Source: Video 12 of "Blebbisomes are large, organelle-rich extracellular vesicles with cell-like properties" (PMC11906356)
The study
The authors describe a class of very large extracellular vesicles released by cultured cells, which they call blebbisomes, and ask how they compare with vesicle types already known, including migrasomes.

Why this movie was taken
It is a comparison movie about migrasomes. It shows B16-F1 mouse melanoma cells; no drug treatment or knockdown is mentioned. The methods say B16 cells were plated on laminin-coated glass. The caption does not name the technique; the frames look like transmitted-light differential interference contrast (DIC), which the paper uses for its time-lapse counts of these vesicles. It is a single greyscale panel with no fluorescent marker; the relief shading is optical, not a stain. Yellow arrowheads were added by the authors to mark the vesicles they identify as migrasomes. The field is 94 µm × 54 µm (about 0.22 µm per pixel) and the movie covers 110 min. No clock is printed and the frame interval is not stated; many of the 66 frames in the file are repeats.

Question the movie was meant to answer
Where and how do the marked vesicles arise, and how do their size, shape and behaviour change, if at all, over time?

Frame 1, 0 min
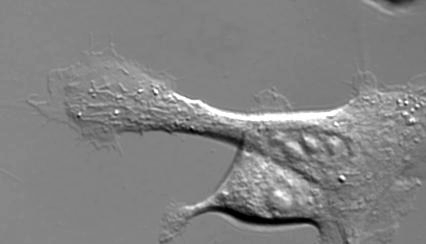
These B16-F1 melanoma cells crawl on laminin by pushing out thin, actin-driven lamellipodia, gripping the matrix through integrins and pulling the rear forward with actomyosin. Where adhesions hold while the cell body withdraws, the membrane is drawn into retraction fibres. In other migrating cells, migrasomes swell on these tethers or at their branch points, in membrane domains rich in tetraspanins and cholesterol, and stay behind when the fibres break. The movie asks whether the marked vesicles arise this way, and whether they then stay passive or keep changing shape.

At the start, at least two cells are spread and pressed together or overlapping, their nuclei recognisable by prominent nucleoli. The upper cell sends a long arm to a flattened, fringed end, where the thread-like organelles aligned with the arm are probably mitochondria. The smooth, inward-curved free edges between adhesion sites suggest a cortex under tension. Fine processes already extend beyond the arm's tip and the upper margin; a single frame cannot separate protruding filopodia from retraction fibres. No vesicle is marked yet, and I see no clear swelling on the fibres. The round refractile bodies lie within the cell outlines, so they are more likely intracellular granules or droplets than migrasomes.

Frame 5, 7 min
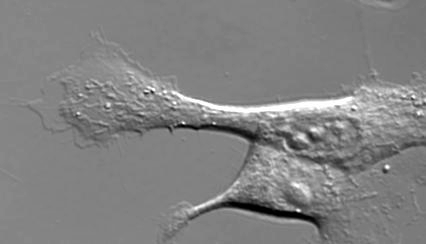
The upper cell is pulling its body in while its arm stays anchored. Beside its nucleus, the broad sheet that overlapped the lower cell has withdrawn, leaving a smooth, inward-curved edge, and the thin flap above its taut upper border has gone. The nucleus has shifted and its outline is clearer. Actomyosin contraction, with adhesions letting go locally, probably drives this. The arm's end remains spread and active: the fine processes at its tip reach farther out, while its top fringe has been remodelled, so filopodial extension probably contributes there. Short spikes along the arm's lower side could be new retraction fibres.

The newly uncovered zone carries faint threads and texture, either the lower cell's thin lamella or membrane left behind. A refractile sphere now sits just outside the retracted edge; it may be the granule seen earlier, so I can no longer assume it is intracellular. With no visible tether or arrowhead, I would not call it a migrasome.

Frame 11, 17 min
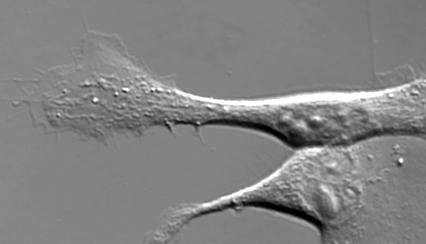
The two cells are peeling apart at the notch between them as each pulls toward its own anchored ends. The seam opens from the arm side, so the notch advances by about 8 µm and the lower nucleus moves about 6 µm the same way. Contact is not lost: beyond the notch, the lower cell's thin, granular lamella still runs along the upper cell's facing edge. The upper cell's body narrows into a taut strap, so cortical actomyosin tension is probably drawing in its overlapping sheet.

Along its outer border the upper cell first draws in a ruffled margin, leaving short spikes at the foot of a long fibre that was already there. By 17 min a thin, thread-edged web reaches out from that foot a few micrometres beyond the old margin, so this is mainly new protrusion rather than retraction fibres. The long fibre itself sways sideways and runs out of the field where another cell's edge lay until 7 min; it may be a tether between the two. Meanwhile the arm's organelle-rich zone advances a few micrometres outward, supporting real spreading there. Two spikes on the arm's inner side lengthen from nearly fixed positions, by more than the edge withdraws, so filopodial growth may contribute.

The refractile sphere shifts with smaller bodies now beside it, so it is probably carried on or in the lower cell's lamella. No vesicle is marked yet, and I see no convincing migrasome swelling.

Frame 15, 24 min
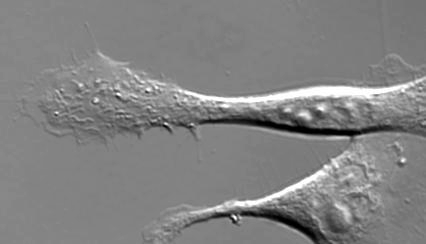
The two cells keep unzipping at the notch but remain in contact behind it. The near end of their contact shifts by more than 10 µm as the lower cell draws its body and nucleus away by about 5 µm. What looks like a narrow bridge is the taut edge of the lower cell's thin lamella, which still meets the upper cell from there to the edge of the field. Faint straight threads lie in the opened gap beside the receding edge, probably retraction fibres still held by laminin adhesions.

The arm's end gives the clearest case of fibre formation so far. Its outer lamella collapses to a point, withdrawing about 4.5 µm, while the outer end of the thread leading from it gives way by only about 1.5 µm, so the thread lengthens from about 4 to 7 µm. It probably began as a filopodium and is now being drawn out as a tether. The long processes ahead of the tip give way to a thin rim, so protrusion there now looks more lamellipodial. The upper cell's web along its outer border fills out into a rounded, ruffled flap, so it is still protruding there while it contracts elsewhere.

A refractile knob on the lower cell's arm becomes more distinct and moves with the arm. It could be a bleb, a budding vesicle or attached material, but its flank position does not suggest a migrasome. No vesicle is marked yet.

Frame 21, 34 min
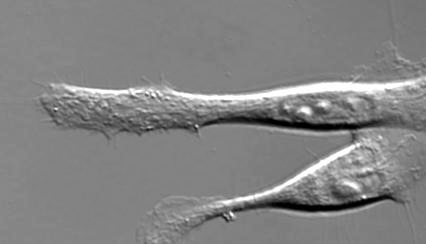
Both cells are now mainly contracting, and retraction is producing likely tethers faster than protrusion covers them. The upper cell's arm first loses its thin outer lamella to a taut, cornered edge, then collapses from a fan into a strap about half as wide. Its leading rim pulls back several micrometres, so the lamellipodial protrusion I inferred there was brief. Fine straight threads remain ahead of the tip and along the outer edge, as expected where small adhesions outlast the lamella. The thread I called the clearest retraction fibre is no longer visible, so not all tethers persist.

The lower cell's broad trailing lamella is drawn in, mostly after 29 min: its far margin sweeps inward, the nucleus moves about 4 µm toward the upper cell, and the body becomes a taut spindle. Threads fan out from its trailing corner and are strong retraction-fibre candidates. Its arm meanwhile spreads a broad lamella, so protrusion and contraction are spatially separated. The taut lamellar edge that spans the notch stretches to about 3 µm by 29 min, then shortens and thickens, and the cells stay in contact behind it.

The upper cell's flap broadens by 29 min, then its flanks draw in while its centre pushes up to a peak about 2 µm farther along the long fibre. The fibre may guide that protrusion, but it sways with the cell, so it does not look like a fixed anchor. No vesicle is marked yet, and I see no clear swelling on these threads.

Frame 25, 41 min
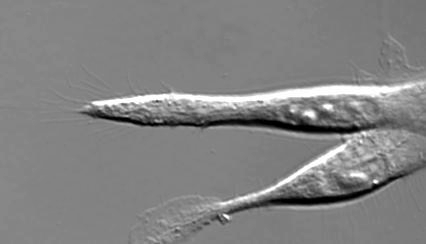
The upper cell is now retracting its arm quickly, leaving a clear array of retraction fibres. The blunt, organelle-rich end narrows to a point and withdraws about 8 µm, while its nucleus shifts only about 1 µm, so the arm itself is shortening. Straight threads fan from the new tip across ground the arm has just left, with many outer ends near its former margin. This favours membrane held by laminin adhesions as actomyosin contraction pulls the arm in; some threads probably began as filopodia.

The lower cell loses its trailing corner as its far margin draws in and its nucleus moves about 3 µm closer to the upper cell, and faint threads remain in the cleared strip. The notch between the cells closes back by about 2 µm, so the unzipping has partly reversed and their contact lengthens. Meanwhile its arm keeps spreading a smooth lamella, with the flank knob still attached.

The setting now suits migrasome formation, but no vesicle is marked and I see no distinct swelling on the fibres.

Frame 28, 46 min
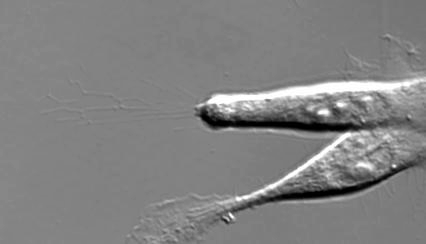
The upper cell's arm has lost its main grip and is snapping back, spinning out the longest retraction fibres so far. Its pointed tip withdraws about 25 µm in roughly 5 min, about three times as far as in the step before, and becomes a blunt stub, while the nucleus moves only about 3 µm. That suggests adhesion failure followed by elastic recoil and actomyosin contraction. Threads up to about 30 µm long now connect the stub to ground near the arm's old tip, so membrane is being drawn out from anchors that still hold. Their outer parts zigzag and branch, probably where pulled fibres meet, merge or remain stuck to laminin. Tiny dots sit at some junctions; in other cells such sites can produce migrasomes, but these could equally be adhesion points or fibre crossings, and none is marked.

The lower cell's smooth lamella turns ragged and ridged, so its spreading has probably stalled or reversed. The upper cell's flap keeps its height but breaks up into knotted strands.

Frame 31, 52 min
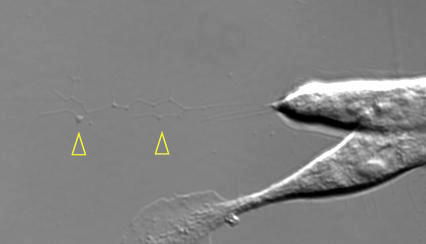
The retraction fibres now carry the first vesicles the authors mark as migrasomes, and both arise on tethers rather than budding from the cell body. The outer one is a distinct swelling, roughly 1.5 µm across, at a bend or junction where only thin thread and tiny dots were seen at 46 min. The inner one is barely a thickening, on a stretch that was nearly straight before. This strengthens the branch-point idea, although an unmarked knot between them shows that not every node was counted.

The upper cell still supplies tether: its tip withdraws another 17 µm or so and sharpens to a point, stretching the array to about 50 µm. Zigzags now extend closer to the cell while the newest fibre stays straight, so older segments probably relax and stick to laminin at their kinks. Membrane flowing into those nodes could cause the swelling, but DIC cannot show it.

The lower cell's ragged lamella has a smooth, arched edge again, so its stall was brief. The strands above the upper cell are no longer visible.

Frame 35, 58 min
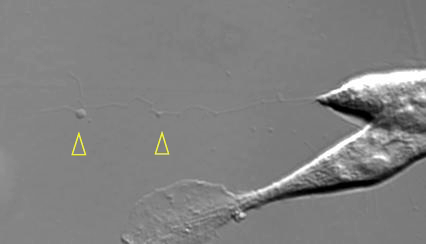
The retraction fibres are merging into a simpler network while the outer migrasome grows. It is now a clear sphere roughly 2 µm across, up from about 1.5 µm, and has hardly moved, so it is probably held by laminin adhesion. The inner vesicle has sharpened into a small bead at a bend. Between and around them, side-by-side zigzag threads have been replaced by one main fibre with few branches, and the unmarked knot is gone. Membrane tethers can zip together to shorten their total length, and the freed membrane could feed the swellings. Some threads may instead have snapped, and fluid uptake could also enlarge a vesicle. Many kinks have shifted or vanished, so they were less firmly stuck than I proposed at 52 min.

The upper cell's tip retracts only about 9 µm, so recoil is slowing, but it still draws out a fibre of about 60 µm. The lower cell's lamella resumes spreading as a rounded fan.

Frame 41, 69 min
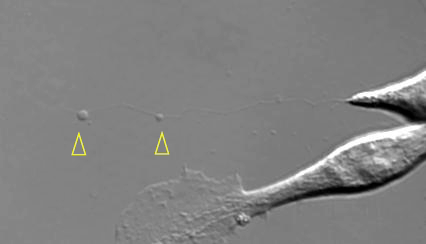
The inner migrasome now catches up while the outer one has nearly finished growing. The inner swells from a bead of about 1.1 µm to a sphere of about 1.5 µm, with most of the gain by 64 min and little after that. The outer stays round and enlarges only slightly, from about 2.0 to 2.1 µm. Both shift by less than 1 µm, so they probably remain held to laminin. Growth thus occurs far from the cell body, and two vesicles on one fibre can grow out of step, the inner lagging by one image (about 6 min). An unmarked dot nearer the cell persists without obvious swelling, so not every node matures.

The tether network keeps simplifying. The outer migrasome's side branch disappears by 64 min, while the inner one is growing, but the zigzag between the vesicles becomes a smooth arc and the distal fibre fades mainly afterwards. Lost or merged tether could therefore supply membrane to the inner vesicle, though the later straightening could contribute little; breakage and fluid uptake remain possible. The upper cell's tip withdraws only about 7 µm, slowing further, and its newest fibre is now kinked, suggesting falling tension.

The cells peel apart again as their notch deepens, and the lower cell's lamella advances with a ragged, spiked edge.

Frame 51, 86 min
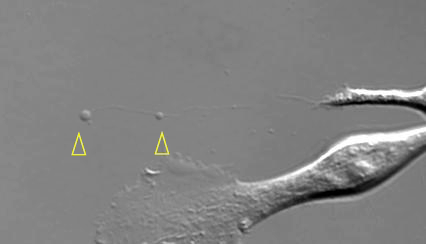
The marked migrasomes have probably been cut loose from the cell that made them. The tether still looks continuous at 77 min, but by 81 min a gap separates the cell's short thread from the outer strand. A small unmarked dot now lies about 8 µm farther out along that strand; if it is the same dot, the outer piece recoiled, so the fibre was still under some tension. Thinning below DIC detection could mimic a break, but the misaligned ends favour rupture.

Both vesicles stay round and nearly unchanged in size. The outer one's shift of about 0.6 µm toward the cell precedes the break, and neither moves noticeably at rupture, consistent with laminin anchorage. They remain joined to each other by a thread.

The upper cell stops retracting: its arm thins to a strap, while the tip turns knobbly and re-extends about 6 µm, mostly after 81 min, probably through renewed protrusion. The lower cell's lamella advances several micrometres and raises a fold, probably a ruffle, at its margin.

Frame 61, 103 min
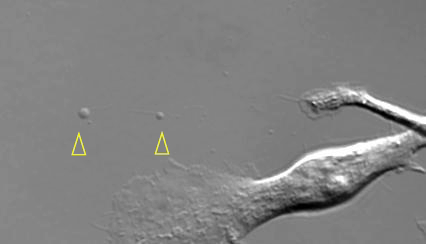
The marked migrasomes are now probably separated from each other as well as from their parent cell. The thread between them is still visible at 95 min, but by 98 min it has a gap, leaving a short stub on the inner vesicle, and the strand on its cell-facing side also fades. Rupture is likely, though remnants could be too thin for DIC. Neither vesicle changes clearly in size or shape, and the inner one stays put while the outer shifts by only about 0.6 µm. Thus neither needs a visible tether to hold its position or shape, which fits passive, laminin-bound remnants.

The upper cell rebuilds a leading edge where it had been retracting: a thin, rounded lamella, probably driven by actin polymerisation, spreads around its tip mainly after 98 min. It advances along the remaining thread, whose outer end stays nearly fixed, so that piece is still anchored.

The lower cell moves its nucleus about 6 µm toward its lamella, whose outer margin retreats by a few micrometres, so its body is catching up while the front stalls.

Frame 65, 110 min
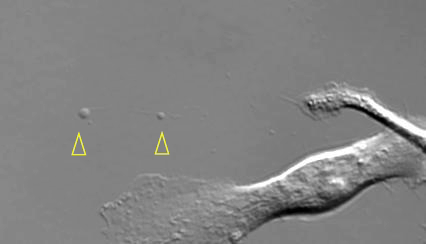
The marked migrasomes end the movie as quiet, anchored remnants while their parent cell keeps remodelling. Neither changes clearly in size, shape or position, and the gap between their thread stubs persists, which supports rupture. Faint thread is still visible on the inner vesicle's cell-facing side, so the fading I noted there was partly low DIC contrast. Across the movie, both arose as swellings on retraction fibres, grew to about 1.5–2 µm, then stayed round, with no visible blebbing or crawling. Membrane supply and laminin binding remain inferences.

The upper cell's new lamella is already unstable: its rounded underside shrinks to a taut, cornered edge, while a ruffled margin extends on the opposite side. Granular organelles fill the tip.

The lower cell draws in the ragged upper margin of its front lamella by about 3 µm but advances its outer corner by roughly 2 µm, probably steering. Its rear flattens into a thin sheet along the upper cell, broadening their contact again.

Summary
These melanoma cells move by spreading lamellipodia over laminin and then pulling in regions whose adhesion fails. Until about 34 min, the upper cell's arm alternated between protrusion and contraction, while the notch between the two cells opened; a thin lamella of the lower cell kept them in contact behind it. By 41 min the arm was retracting and leaving straight fibres. Between 41 and 46 min its tip withdrew about 25 µm, probably by adhesion failure and actomyosin-driven recoil. Its membrane remained anchored to ground the arm had covered, forming a branched, zigzag network of retraction fibres.

Two swellings on this network were marked by 52 min. As the network simplified towards one main fibre, the outer reached about 2 µm by 58 min and the inner about 1.5 µm by 64–69 min. The tether to the cell probably broke between 77 and 81 min, and the thread between the vesicles between 95 and 98 min. Both vesicles stayed put while the parent cell rebuilt an unstable leading edge and the lower cell kept remodelling its lamella.

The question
The movie answers this clearly for two vesicles from one cell. Both arose on retraction fibres, at bends or possible junctions tens of micrometres from the retreating tip, not by budding from the cell body. The 46 and 52 min frames show fibres before distinct swellings; 58 and 64 min show most of the growth. From 69 to 110 min they stayed round, nearly constant in size and within about 1 µm of place, even after apparent rupture, with no visible blebbing or crawling. A blebbisome marked in the study's companion migrasome movie, also sampled every few minutes, changes outline from image to image, so quietness here is a real contrast. The answer is partial on mechanism: DIC cannot show membrane flow, tetraspanins, adhesion molecules or contents, and distinct images come only about every 6 min, so brief or subresolution shape changes could be missed.

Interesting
1. The two vesicles grew out of step: the outer mostly between 46 and 58 min, the inner mostly between 52 and 64 min, while parallel threads and side branches disappeared but before the remaining zigzag straightened. Merging tethers may feed membrane to swellings. Alternatively, raised membrane tension may start them: in other cells and in model tubes, tension or osmotic swelling makes bulges preferentially at fibre junctions (PMC11900186), and the fast recoil here may have raised tension (moderate confidence in timing, low in cause). Photobleaching a labelled tetraspanin or membrane dye, or laser-cutting the tether before growth, would test membrane supply; a tension-reporting dye and osmotic shifts would test the alternatives.

2. Both vesicles held position and size after their threads apparently broke, so they may have their own laminin adhesions and a sealed or stable membrane (fairly confident they are anchored, unsure how). In other cells integrins concentrate on the underside of migrasomes, and a laminin-binding integrin increases their number on laminin (PMC5674152). Integrin-blocking antibodies, controlled flow and a fluorescent membrane marker, to confirm rupture, would test this.

3. After the tether broke, the parent cell's tip re-extended from 81 min and spread a lamella along its leftover, still-anchored thread by 103 min. Retraction fibres may guide renewed protrusion, or lost tension may permit it; coincidence is possible with one case (low confidence). Severing or removing the thread by laser, with an actin reporter, and comparing regrowth direction and timing would separate these.

